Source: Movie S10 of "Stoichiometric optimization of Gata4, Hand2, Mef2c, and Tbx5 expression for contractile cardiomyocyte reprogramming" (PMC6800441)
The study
The authors transduce mouse embryonic fibroblasts with retroviruses encoding cardiac transcription factors: Gata4 (G), Hand2 (H), Mef2c (M) and Tbx5 (T). Single vectors carry the genes joined by 2A peptides; changing gene order alters the relative protein levels. The authors compare how the different vectors affect the cells' cardiac features.

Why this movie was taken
It is one of two example movies for the four-gene vector in the order M-G-H-T, in a set that also covers other vectors. The fibroblasts are from wild-type mice, cultured in cardiac induction medium with TGF-beta inhibitors, and filmed live at day 18 after transduction with a 20X objective. Single greyscale panel, apparently transmitted light (phase-contrast-like); no fluorescent marker is described. No clock, scale bar or label is visible; frame interval and duration are not stated. Many frames are repeats (about 45 distinct of 347), so playback speed may not be real time.

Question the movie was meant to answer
Do any cells in this field show spontaneous contraction at this stage, and if so, where and in what pattern over time?

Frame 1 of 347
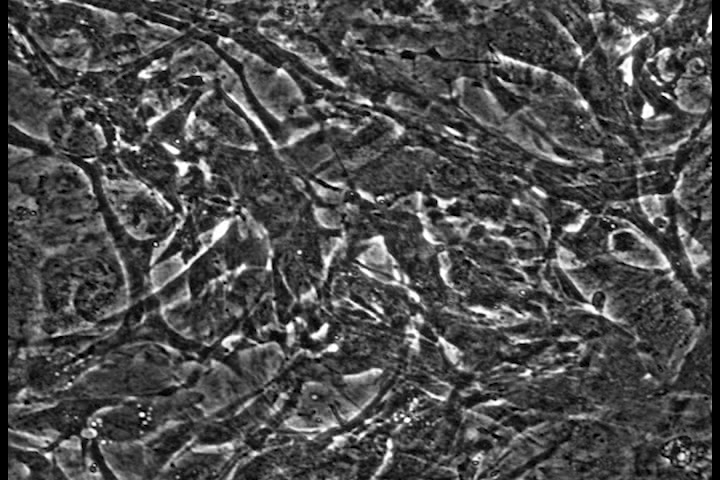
This culture is a dense layer of mouse embryonic fibroblasts, 18 days after receiving a vector that makes them express Mef2c, Gata4, Hand2 and Tbx5. These factors cooperate on cardiac enhancers, switching on sarcomere, ion-channel and calcium-handling genes, while the TGF-beta inhibitors restrain the competing fibrotic, myofibroblast programme. Reprogramming is typically patchy, so converted, partly converted and unconverted cells probably lie side by side here.

In a functional cardiomyocyte, depolarisation opens L-type calcium channels, the entering calcium triggers release from the sarcoplasmic reticulum, and calcium bound to troponin lets myosin pull on actin; SERCA then pumps calcium back and the cell relaxes. A spontaneous beat therefore tests whether excitation, calcium cycling and sarcomeres work together, and its spread tests whether neighbours are coupled, electrically or only by mechanical tugging.

The cells are well spread and mostly attached. Broad, flat cells with granular cytoplasm are crossed by long, thick, spindle-shaped or branched cells, and near the centre a branched cell body with a visible nucleus extends processes among its neighbours. Such shapes fit either induced myocytes or tensed fibroblasts; no clear striations are resolved, and without a marker identity stays open. A single frame cannot show beating, so this one serves as the position reference against which shortening and recoil can be judged.

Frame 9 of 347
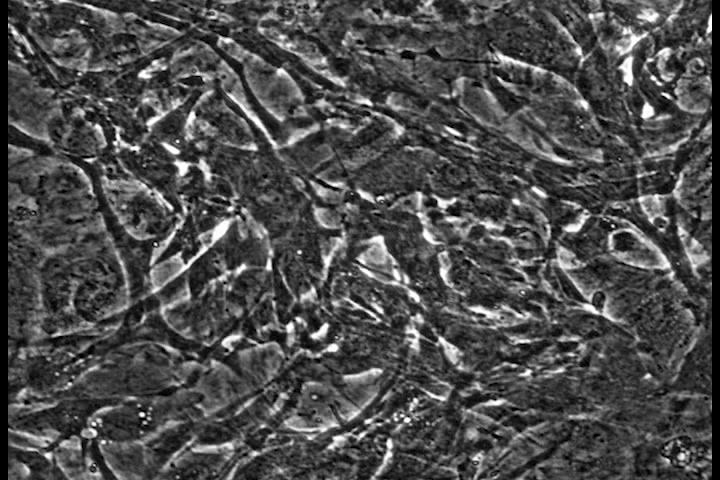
Nothing new is seen of the cells here. The thick branched processes, the small triangular patch wedged among its neighbours (a gap or a thin lamella, since no nucleus shows in it) and the broad, granular cells match the reference state exactly, because the movie is still showing the same exposure of the layer.

The match therefore cannot say whether the cells are at rest. Some of them could even be caught mid-beat in this first exposure: one position alone does not distinguish a cell shortened by myosin from one whose calcium is back in its stores. Beating can only be judged once a second moment is available and borders, granules and nuclei can be compared between the two.

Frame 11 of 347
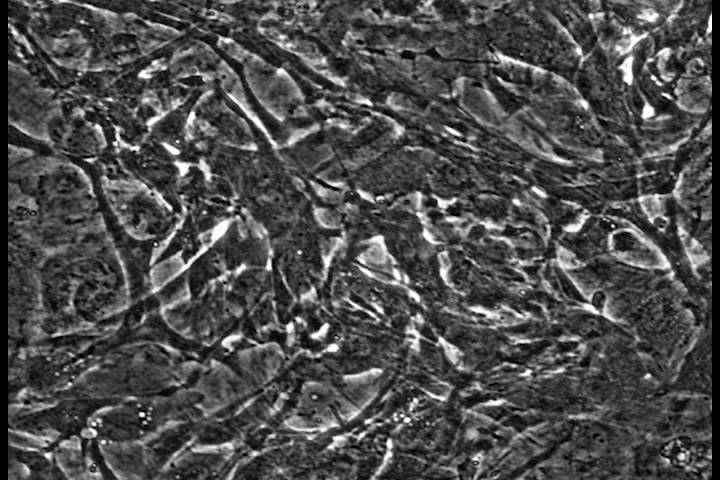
Several groups of cells have moved, so this layer is mechanically active. In the packed patch, the border under the large, smooth-bodied cell is drawn toward the central branched cell, and packed cells farther out shift the opposite way. In the fibrous cell below the triangular patch, the two ends come slightly closer. On the far side of the branched cell, parts of a cluster of small cells move in opposing directions. The slender cell curving around the rounded cells lengthens. Each shift is tiny, on the order of 1% of a large cell's length, while the broad, flat cells and the branched cell's nucleus stay put, so this is not stage drift.

Local, opposed movements of this kind are what small contractions and relaxations within the layer would produce: where calcium rises, myosin pulls on actin and attached borders follow; where SERCA clears it, borders slide back. Which cells shorten actively and which are dragged through shared adhesions cannot yet be told, and passive readjustment is not excluded until the same borders return.

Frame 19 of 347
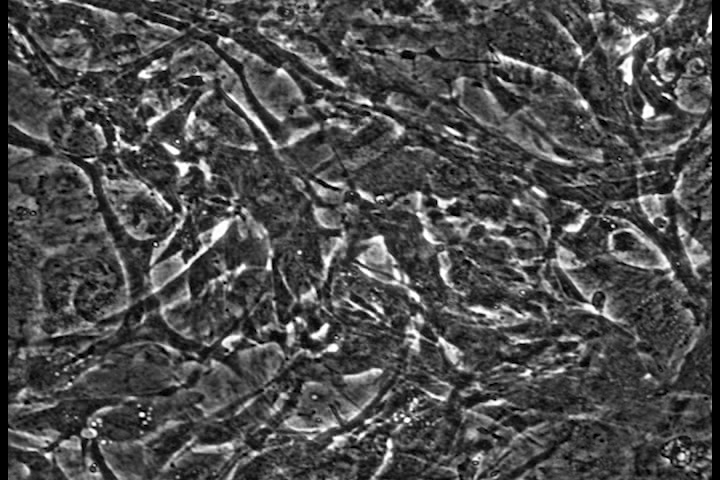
The cells are seen in the same shifted positions as before, because no new exposure has been shown. The border under the large, smooth-bodied cell is still displaced toward the branched cell, and the small cells on the branched cell's far side are still displaced too.

This is not evidence that a contraction is being held. It leaves open whether the shift is a brief twitch, in which calcium is cleared and the border springs back, or a lasting rearrangement of adhesions and stress fibres. Recoil of the same borders at the next moment would favour a beat; persistence would favour slow remodelling.

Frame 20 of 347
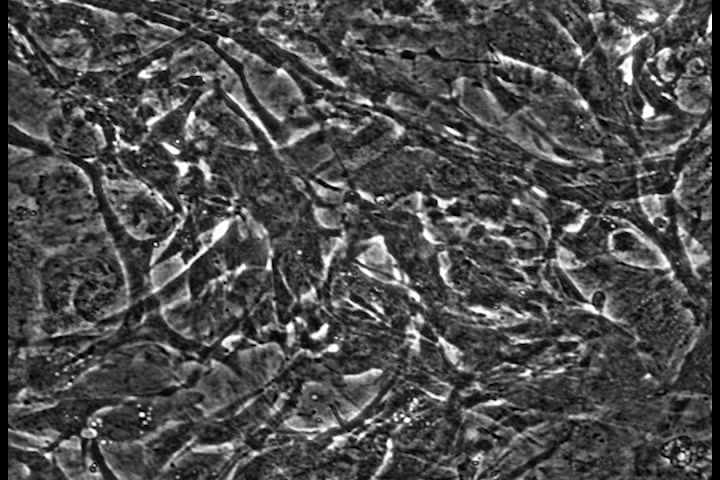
The displaced cells have sprung back, which completes a first twitch-like cycle. The border under the large, smooth-bodied cell has returned to its starting position, as have the packed cells farther out, and the small cells on the branched cell's far side have also relaxed. A shift and full return over one exposure is what a beat should give: calcium release, brief myosin pull, then reuptake and elastic recoil. Slow spreading or adhesion remodelling would not reverse so completely.

Other cells are displaced in their place. The dark cell between the small round granule beside the branched cell and the far flank of the triangular patch has shortened slightly, by roughly 1%, with the two ends drawn toward each other. The curved border of the broad, flat cell near the elongated fibrous band has also shifted. The triangular patch's apex holds but its lower tip moves a little.

Activity therefore appears at different places at different moments, so the field is probably a mosaic of active cells, with neighbours tugged through adhesions. Calcium is not reported here, so excitation is inferred from movement alone.

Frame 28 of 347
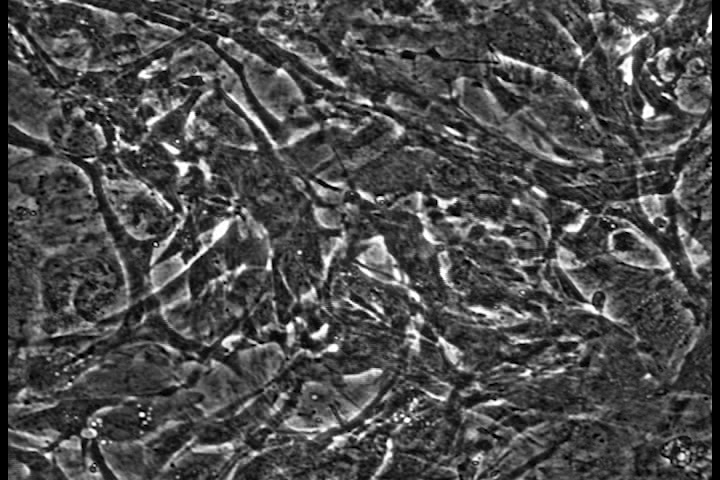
A further movement is under way, concentrated among the packed, fibrous cells and in the fibrous cell below the triangular patch. Their borders are serrated because alternate image lines carry the old and the new position, so the serration here records real displacement between two moments. The border under the large, smooth-bodied cell moves far less than it did in the preceding twitch, and the broad, flat cells away from the patch stay still.

The activity has therefore moved on within the patch: the cells that twitched first have mostly relaxed while their neighbours change length. Separate cells firing at their own times would do this, and so would excitation or mechanical tugging passing from one to the next. The new positions are only half revealed, so the size of the shortening cannot be judged yet.

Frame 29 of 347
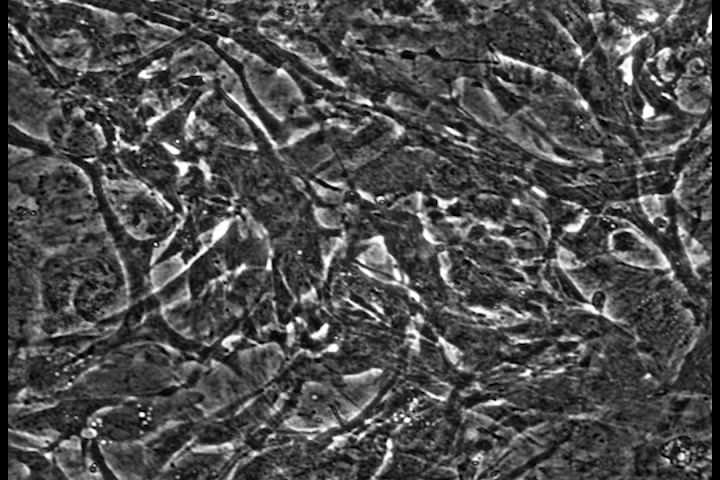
Packed cells beside the branched cell have shortened. Two bright borders within the fibrous, densely packed group have moved toward each other, closing the distance between them by about 3%, and one end of the fibrous cell below the triangular patch has been drawn inward, shortening it by about 1%. The serrated edges are now sharp because every line shows the new position.

Convergence from both ends marks active shortening better than a one-way shift does, since a cell merely dragged by a neighbour would move as a whole. The cell between these borders is thus a likely site of contraction, with calcium bound to troponin and myosin engaged on actin. The border that twitched earlier stays close to its relaxed position, so these cells do not all contract together. The dark cell beside the triangular patch is partly back toward its resting length.

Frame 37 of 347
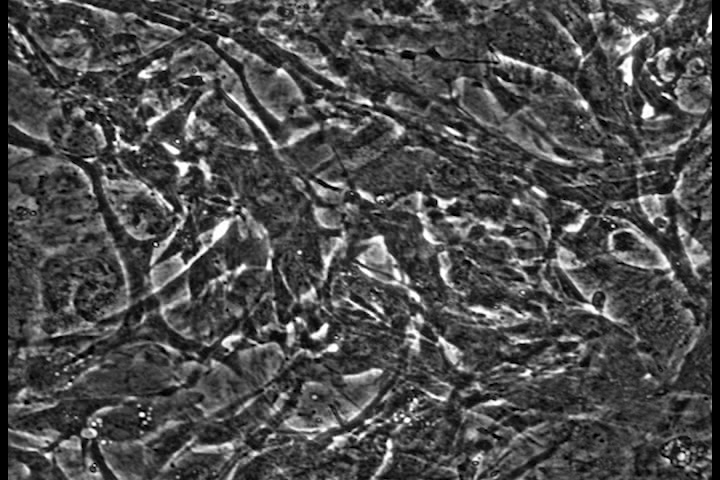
The packed cells relax. The two borders that had converged have moved apart to their earlier spacing, the inward-drawn end of the fibrous cell below the triangular patch has slid back, and the curved border near the fibrous band is settling too. Movement elsewhere is slight, except beside the rounded cells, where the slender curved cell shortens a little.

This is a second complete cycle of shortening and recoil, in different cells from the first. Return to the same spacing fits calcium being pumped back into stores while elastic elements and adhesions restore length; creeping fibroblasts would not be expected to retrace their path. Most of the patch is now near a shared resting position, which makes this a better mechanical baseline than the opening frame, in which some cells were already displaced.

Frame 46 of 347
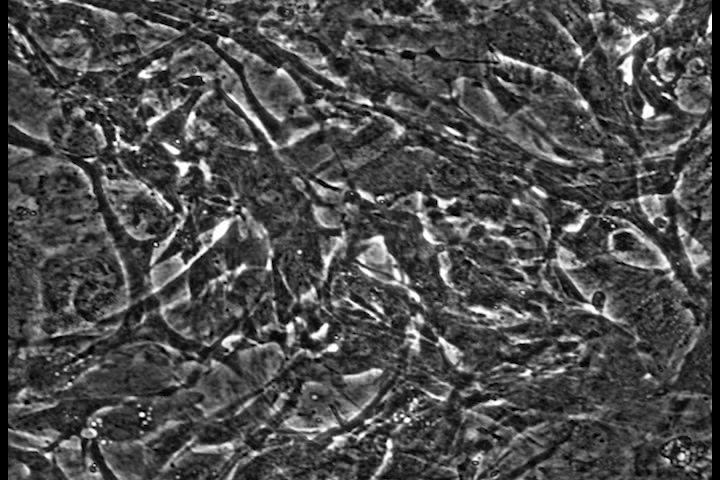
The central branched cell contracts. Its upper arm is pulled down toward the cell body while its lower side moves up, so the cell shortens by about 1.4% between the two. Its nucleus, lying between these converging ends, barely moves, as expected near the middle of a cell shortening from both sides. A few borders next to the branched cell are drawn along slightly.

The packed patch stays almost still at the same moment, including the border under the large, smooth-bodied cell, so the branched cell is not simply being dragged by the group that twitched earlier. This makes it a strong candidate for an induced cardiomyocyte with working contractile machinery, although neither sarcomeres nor calcium is visible here. Slow stress-fibre tension could also shorten a cell, but recoil would be needed to tell the two apart.

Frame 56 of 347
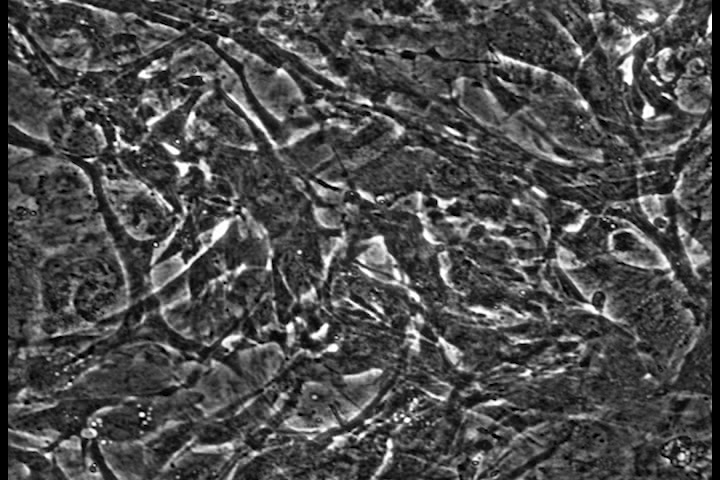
The branched cell relaxes. Its lower side has returned to its resting position and its upper arm most of the way, so the cell is close to its former length. Shortening followed promptly by recoil supports a twitch over a steady increase in stress-fibre tension, which would have persisted.

Meanwhile, packed cells farther out in the fibrous group are displaced again, away from the branched cell, and a border beside the rounded cells is shifted. The border under the large, smooth-bodied cell remains at rest. Each group thus follows its own timing. Such mixed activity is plausible in a culture where cells convert to different degrees and pacemaking currents and calcium stores mature unevenly, though mechanical pull between neighbours could add to it.

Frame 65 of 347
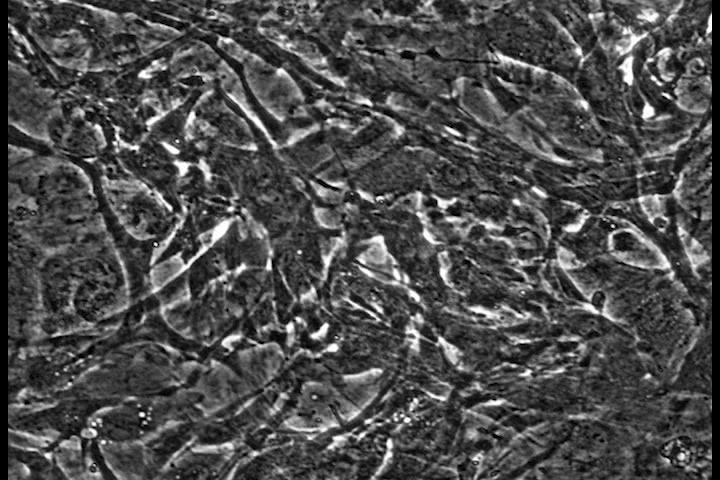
The packed patch twitches again. The border under the large, smooth-bodied cell is drawn toward the branched cell in the same direction and by nearly the same amount as in its first displacement, six exposures earlier. The same parts of the small-cell cluster on the branched cell's far side move with it, again away from the branched cell. Packed cells farther out and a fibrous end beyond them are displaced as well. The branched cell itself stays close to rest.

A repeat of the same shift by the same borders is hard to explain by drift, creeping or image noise, and points to a recurring contraction. The paired timing on both sides of the branched cell could mean electrical coupling, mechanical linkage or coincidence between independent pacemakers. In induced cardiomyocytes from a related four-factor protocol, connexin-43 appears at cell borders [PMC4579788], so coupling is possible but not shown here. Whether this second twitch reverses like the first remains to be seen.

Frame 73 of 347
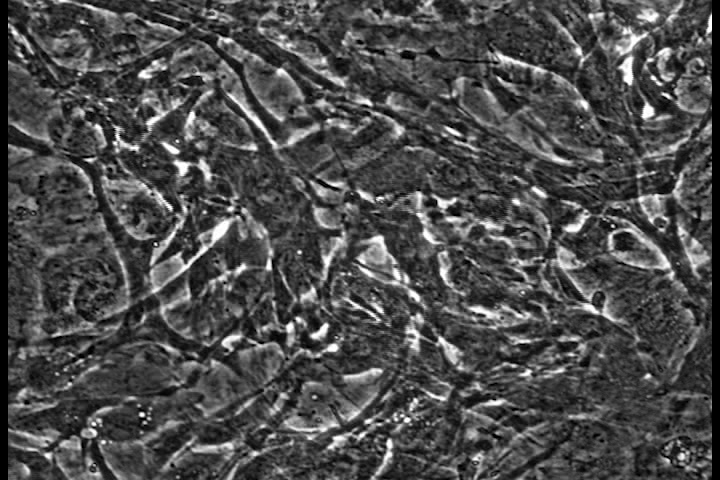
The cells are caught in mid-movement. The border under the large, smooth-bodied cell, the packed cells beside it, the strands of the fibrous cell below the triangular patch and the small cells on the branched cell's far side all have comb-like edges, because alternate image lines show their previous and next positions. Broad, flat cells elsewhere stay smooth, so only the active groups are moving.

Under the smooth-bodied cell, the new lines already show the border back near its resting place, so this group is recoiling from its contraction as calcium is presumably pumped back. Other parts are moving away from rest instead: the ends of the fibrous cell below the triangle are approaching each other, and a bright border in the far-side cluster is shifting. One group relaxes as neighbours contract, so excitation or pull may be passing between them, or separate cells may be firing on their own.

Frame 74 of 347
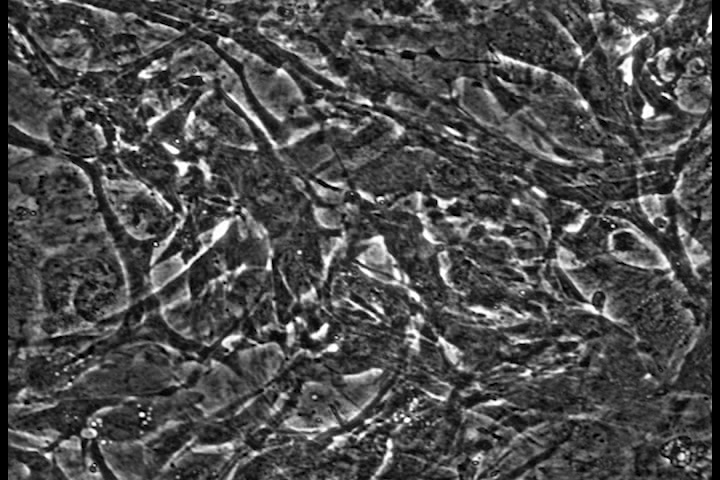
The border under the large, smooth-bodied cell has completed its second beat-like cycle and is back at rest. The dark cell between the round granule and the far flank of the triangular patch has shortened in turn, with both ends converging as they did after the first twitch. The same order has now occurred twice: first the border under the smooth-bodied cell, then, one exposure later, the dark cell beside the triangle.

The fibrous cell below the triangular patch is also short, by about 3% between its strand tip and lower part, and a bright border in the far-side cluster is displaced. Edges are sharp again because every line shows this new state.

A repeated sequence favours linked activity over unrelated twitches. It could be electrical coupling with a delay, or the first cell's pull and release loading the next. Calcium is not imaged, so the two cannot be separated.

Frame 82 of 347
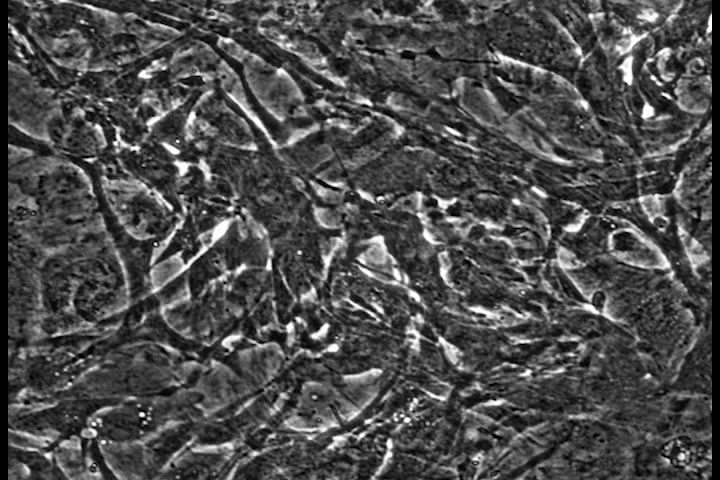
Relaxation spreads through the packed patch. The fibrous cell below the triangular patch lengthens back to nearly its resting spacing, and the dark cell between the granule and the triangle's flank is about halfway recovered. The border under the large, smooth-bodied cell stays at rest.

The small cells on the branched cell's far side behave differently: the bright border displaced a moment ago remains displaced, and two further borders of the same cluster have joined it. This cluster therefore stays active for longer, either because several cells contract one after another or because one contraction holds its neighbours under tension. A slow fall in calcium, from immature reuptake, could prolong it, but this is a guess without a calcium signal. The two sides of the branched cell, displaced together earlier, are now clearly out of step.

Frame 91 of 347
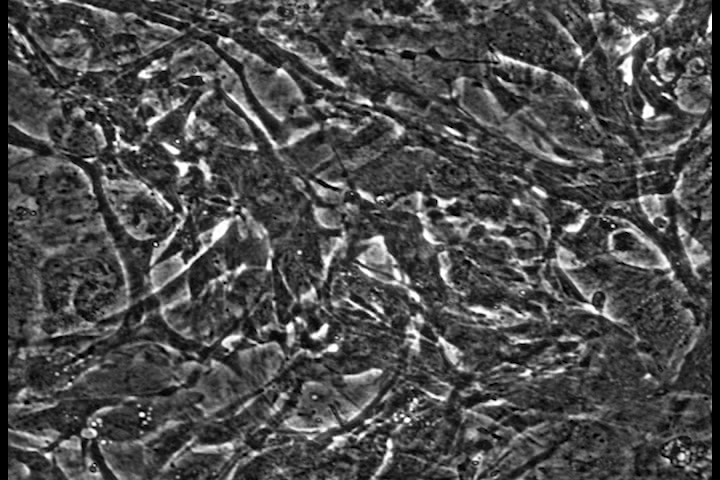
The small cells on the branched cell's far side relax together, with the borders that had stayed displaced now back in place. The dark cell beside the triangular patch has also returned to its resting length, so the sequence begun by the second twitch under the smooth-bodied cell appears to be over.

At the same time, packed cells farther out in the fibrous group shift away from the branched cell again, as they have done before. This is another displacement of the same site in the same direction, so these cells probably have their own recurring contraction or are repeatedly pulled by one that does. The border under the large, smooth-bodied cell does not join in, so strong coupling of the whole patch is unlikely. Recoil of the packed cells would confirm that this too is a brief beat.

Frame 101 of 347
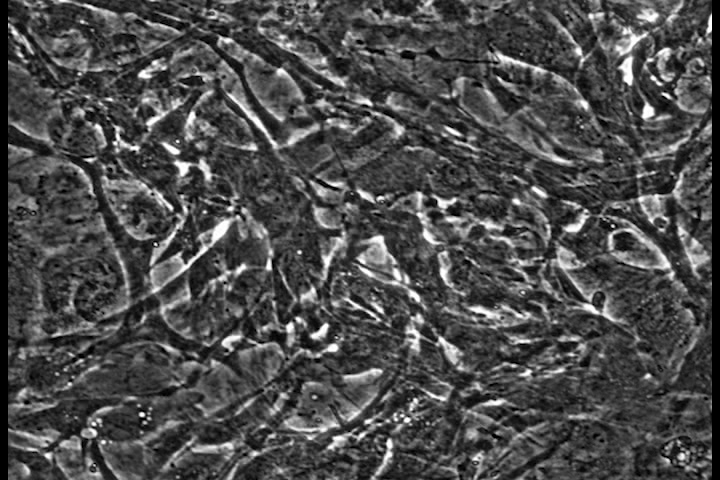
The packed cells farther out recoil to their resting position, ending another short twitch, and most of the layer is now quiet. The triangular patch, the border under the large, smooth-bodied cell, the fibrous cell below it and most of the far-side cluster all lie close to their resting positions.

The branched cell's upper arm shifts slightly toward the body, about a third as far as in its earlier contraction, while its lower side does not move. This could be a weak twitch, the start or end of a beat only partly sampled, or a neighbour's pull. The broad quiet fits a pause between beats, with calcium low and elastic tension restored. Since active sites have repeatedly returned to the same positions, the layer seems able to contract and relax without lasting deformation.

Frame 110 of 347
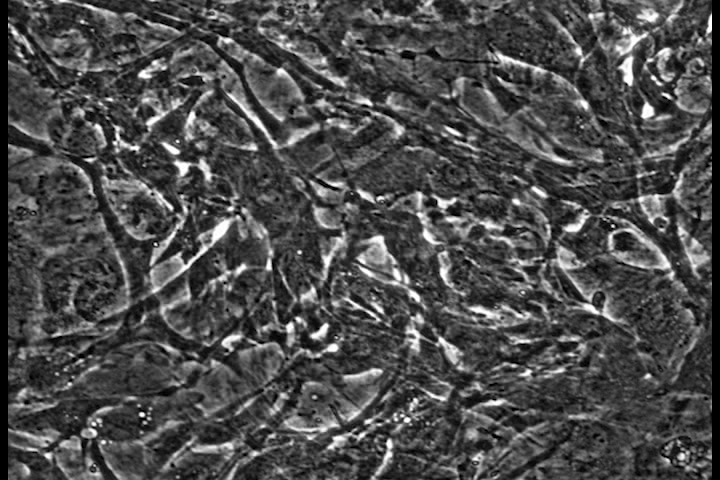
The slender cell curving around the rounded cells contracts. The bright gaps at either end of its narrow part move toward each other, shortening the stretch between them by nearly 5%. Convergence from both sides suggests shortening within that cell, where drift or a one-way pull would carry both ends together. The rounded cells next to it shift only slightly.

The rest of the layer is in a pause. The packed patch and the fibrous cell below the triangle stay at rest, and the branched cell's arm has returned after its slight shift. The fibrous band of elongated cells beneath the broad, flat cell also holds its attachments; its fine lines are probably aligned actin bundles or closely stacked edges, with no striations resolved, so its identity stays open. The slender cell thus fires while the other active groups are quiet, which argues for its own pacemaker, or at least its own timing.

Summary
Fibroblasts made to express Mef2c, Gata4, Hand2 and Tbx5 can switch on cardiac genes, but a beat also needs pacemaking, calcium release, sarcomeres and calcium reuptake to work together. In this layer several cells or small groups make brief, reversible, beat-like movements, while broad, flat cells and most nuclei around them stay still. Active sites are the border under the large, smooth-bodied cell, the packed cells beyond it, the dark and fibrous cells around the triangular patch, the central branched cell, the small-cell cluster on its far side, and a slender cell curving around the rounded cells. Movements are small: local shortening is about 1–5%, so they are easily missed by eye.

The movie holds only 13 different moments, frames 1–115, each shown for several frames. The series restarts at frames 116 and 232, so later frames add nothing. Runs of identical frames are one held exposure, not resting cells, and the serrated edges at frames 28 and 73 are two moments interleaved line by line.

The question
Yes, as far as movement can show: cells here contract spontaneously, locally and out of step. The clearest recurrence is under the smooth-bodied cell, displaced in the same direction at frames 11 and 65 and back at rest one exposure later. Each time, the dark cell beside the triangle shortened one exposure later (frames 20 and 74). Packed cells shortened by about 3% at frame 29; cells farther out in that group were displaced at frames 11, 56 and 91, recovering afterwards. The branched cell shortened by about 1.4% at frame 46 and had mostly re-lengthened by frame 56. The slender cell shortened by nearly 5% at frame 110, near the end of the series, so its recovery from that contraction is not seen.

No contraction crosses the whole layer at once. Two repeats six exposures apart suggest a rhythm, but the interval in seconds is unknown and faster beats could fall between exposures. Movement alone cannot separate a beating cell from one tugged by its neighbour, and calcium is not imaged.

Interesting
First, twitches under the smooth-bodied cell coincided both times with movement on the branched cell's far side, although the branched cell did not shorten then. This could be electrical coupling, mechanical pull or coincidence; confidence is low with two events. Connexin-43 occurs at the borders of cells reprogrammed with a related cocktail [PMC4579788]. Calcium imaging with gap-junction block and with blebbistatin would help: blebbistatin should stop the movement while largely sparing calcium transients, and gap-junction block should break electrical coupling.

Second, the branched cell shortened from both ends around a nearly still nucleus, then recoiled. I think it is probably an induced cardiomyocyte, but no striations are resolved here. The same study's titin reporter movie for this vector (Movie S21) does show striated cells, so sarcomeres are possible. Troponin T and alpha-actinin staining after filming would test this cell.

Third, taut fibrous bands and broad, flat cells stayed still. They may be unconverted fibroblasts, or cells with cardiac genes but no working pacemaker or sarcomeres; confidence is low. Isoproterenol would help, since it made some silent induced cardiomyocytes beat in related cultures [PMC4579788].

